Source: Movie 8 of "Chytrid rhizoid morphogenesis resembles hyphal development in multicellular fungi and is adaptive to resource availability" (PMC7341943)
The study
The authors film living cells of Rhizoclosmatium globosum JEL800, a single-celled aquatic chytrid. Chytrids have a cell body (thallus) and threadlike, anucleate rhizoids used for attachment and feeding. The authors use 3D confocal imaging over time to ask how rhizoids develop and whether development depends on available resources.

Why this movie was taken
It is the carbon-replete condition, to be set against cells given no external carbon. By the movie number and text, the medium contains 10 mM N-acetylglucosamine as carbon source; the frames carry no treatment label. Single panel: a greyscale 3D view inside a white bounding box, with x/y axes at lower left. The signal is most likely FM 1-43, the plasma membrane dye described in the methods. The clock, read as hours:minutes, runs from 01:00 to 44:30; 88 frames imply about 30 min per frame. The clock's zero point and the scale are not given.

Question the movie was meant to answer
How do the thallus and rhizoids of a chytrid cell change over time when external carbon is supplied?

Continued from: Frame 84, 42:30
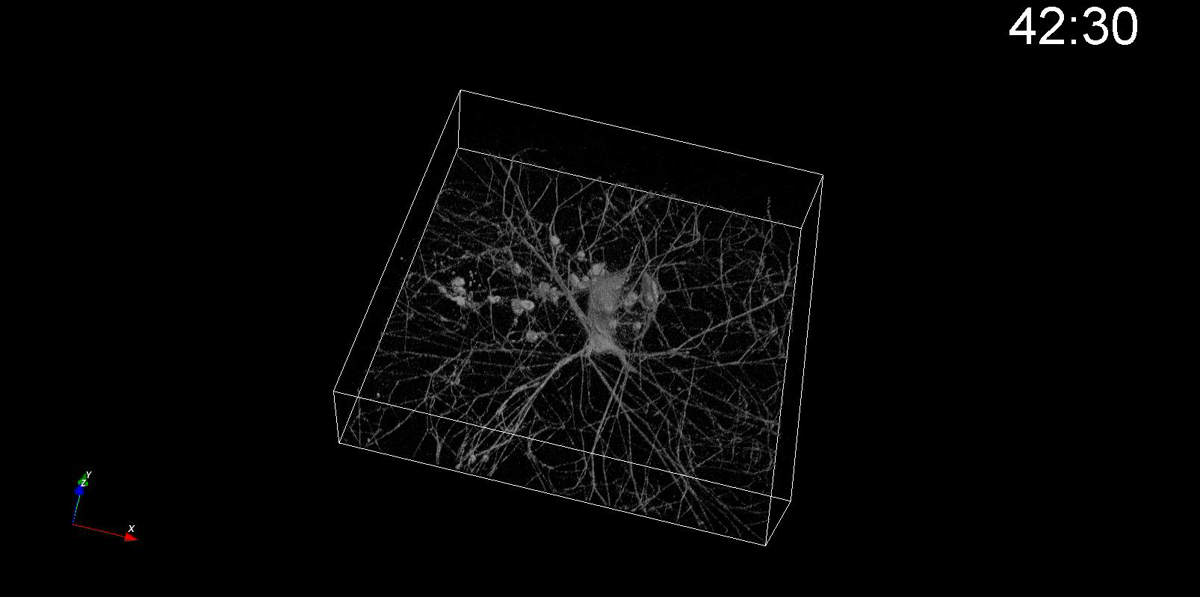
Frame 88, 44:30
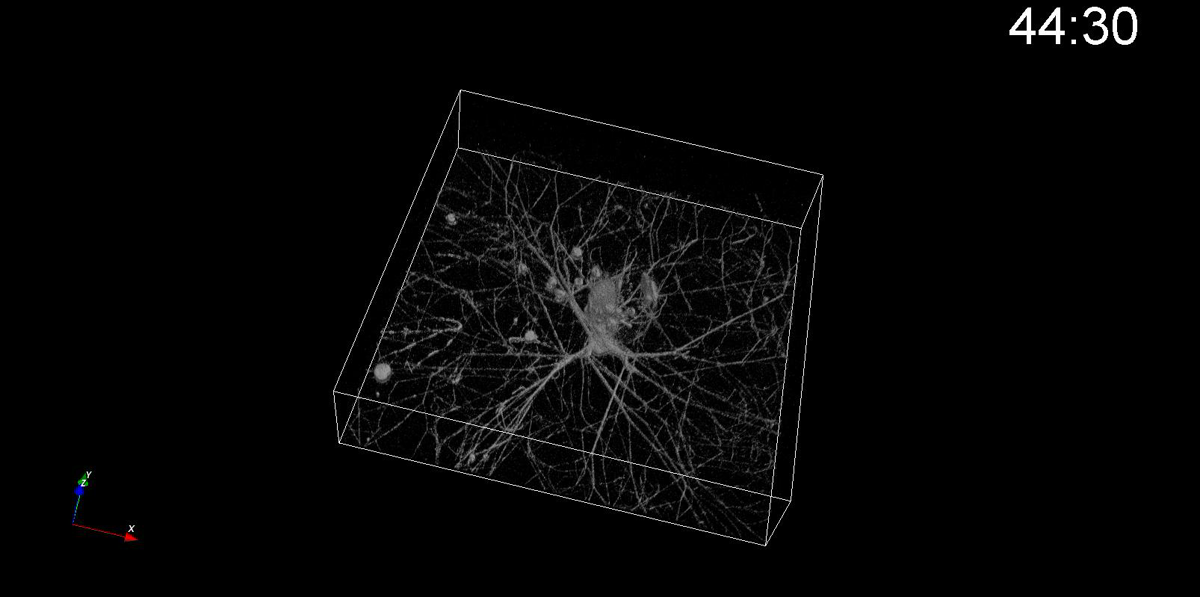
The cell has finished its reproductive cycle, and the released bodies are dispersing from a spent thallus. About half of them leave the view or shift position by 43:00, and at least two more leave between 43:30 and 44:00. The rest mostly hold their places, though a small group appears between the sporangium remnants at 43:30 and thins by 44:30. The movers were probably swimming zoospores. The stationary ones may be encysting, stuck or dead, and none clearly grows a rhizoid.

One stationary body beyond the trunk lies against a short hooked thread, recalling the founding cell. A retained flagellum would fit, but a parental rhizoid passing behind it would look the same. A body roughly 1.5 times as wide as the others arrives at the volume's edge by 43:00 and rounds up, perhaps an incompletely cleaved or fused spore.

The sporangium remnants neither refill nor expand, consistent with growth ending at discharge. The main rhizoids persist, but the resolved network shrinks by about a sixth, chiefly by 43:30. Some distal rhizoids look beaded, and a hairpin bend is present by 43:00, probably from slackening or displacement. The parent's rhizoids may be losing tension, membrane or simply dye signal, and those that remain are not thereby shown to be alive.

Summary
A chytrid cell feeds through anucleate rhizoids and converts what it takes up into a sporangium, whose contents become zoospores. At 01:00 this cell was a tiny body with one hooked thread that never grew. Rhizoids emerged on the other side by 02:00, from what proved to be one shared base, and branched by 06:30. From 10:00 to 17:30 they extended and forked beyond the imaged volume, while the body swelled at a steady proportional pace and an apophysis formed at its base. Until about 27:30 fine branches filled the gaps and the trunks thickened, partly by bundling. The sporangium's proportional growth eased after 22:30, stalled from about 30:30 to 36:00, and then rose slightly to a near-plateau at 42:00, at roughly nine times its starting width. The network was by then mostly maintained. Between 42:00 and 42:30 the sporangium emptied, most probably by releasing zoospores through cleavage I could not resolve. By 44:30 some released bodies remained beside a collapsed sporangium and a thinner but persisting rhizoid network.

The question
The movie answers this clearly for the visible course of development and partly for the role of carbon. With carbon supplied, rhizoids lead at first (01:00 to 06:30). Rhizoids and thallus then grow together, through extension and dense branching with sporangium swelling (17:30, 27:30). Rhizoid expansion and sporangium growth fade together (33:00), the sporangium plateaus (42:00) and its contents are released (42:30, 44:30). Completing this cycle after such enlargement suggests that the cell assimilated external carbon. A companion cell on the same clock (Supplementary Movie 9, unlabelled but presumably the carbon-free condition) also sent out long rhizoids, yet its body barely widened in 43 h and it released nothing. That contrast supports a role for carbon in thallus growth and reproduction, but it is one cell against one. Rhizoids leaving or entering the volume also prevent a full count of length or tips.

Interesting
The hooked thread kept its place and shape from 01:00 until new branches hid its hook near 22:00; its shaft was still visible at 22:30 and was lost by about 24:30. It is probably a zoospore flagellum that was not retracted, although retraction normally takes about 2 h [PMC12659703]; an arrested germ tube is the alternative. I am fairly confident that it is not a growing rhizoid, because the companion cell carries a similar thread that also never grows. Tubulin or axoneme labelling, with filming from the swimming stage, would decide.

The sporangium stalled for hours before its surface turned granular, and discharged about 12 h after the stall began. This could be a programmed switch to spore formation or local carbon depletion, and I cannot choose between them. Replacing the medium at about 27:30, while imaging nuclei and cleavage membranes, would separate them.

Rhizoids gathered into multistranded trunks, and the trunk beside the sporangium straightened when it emptied. New rhizoids may follow older ones, and the swelling sporangium may load them mechanically. I am fairly sure of the bundling but less sure of its cause. High-resolution tip tracking would test guidance, and puncturing a full sporangium with a laser would test loading.

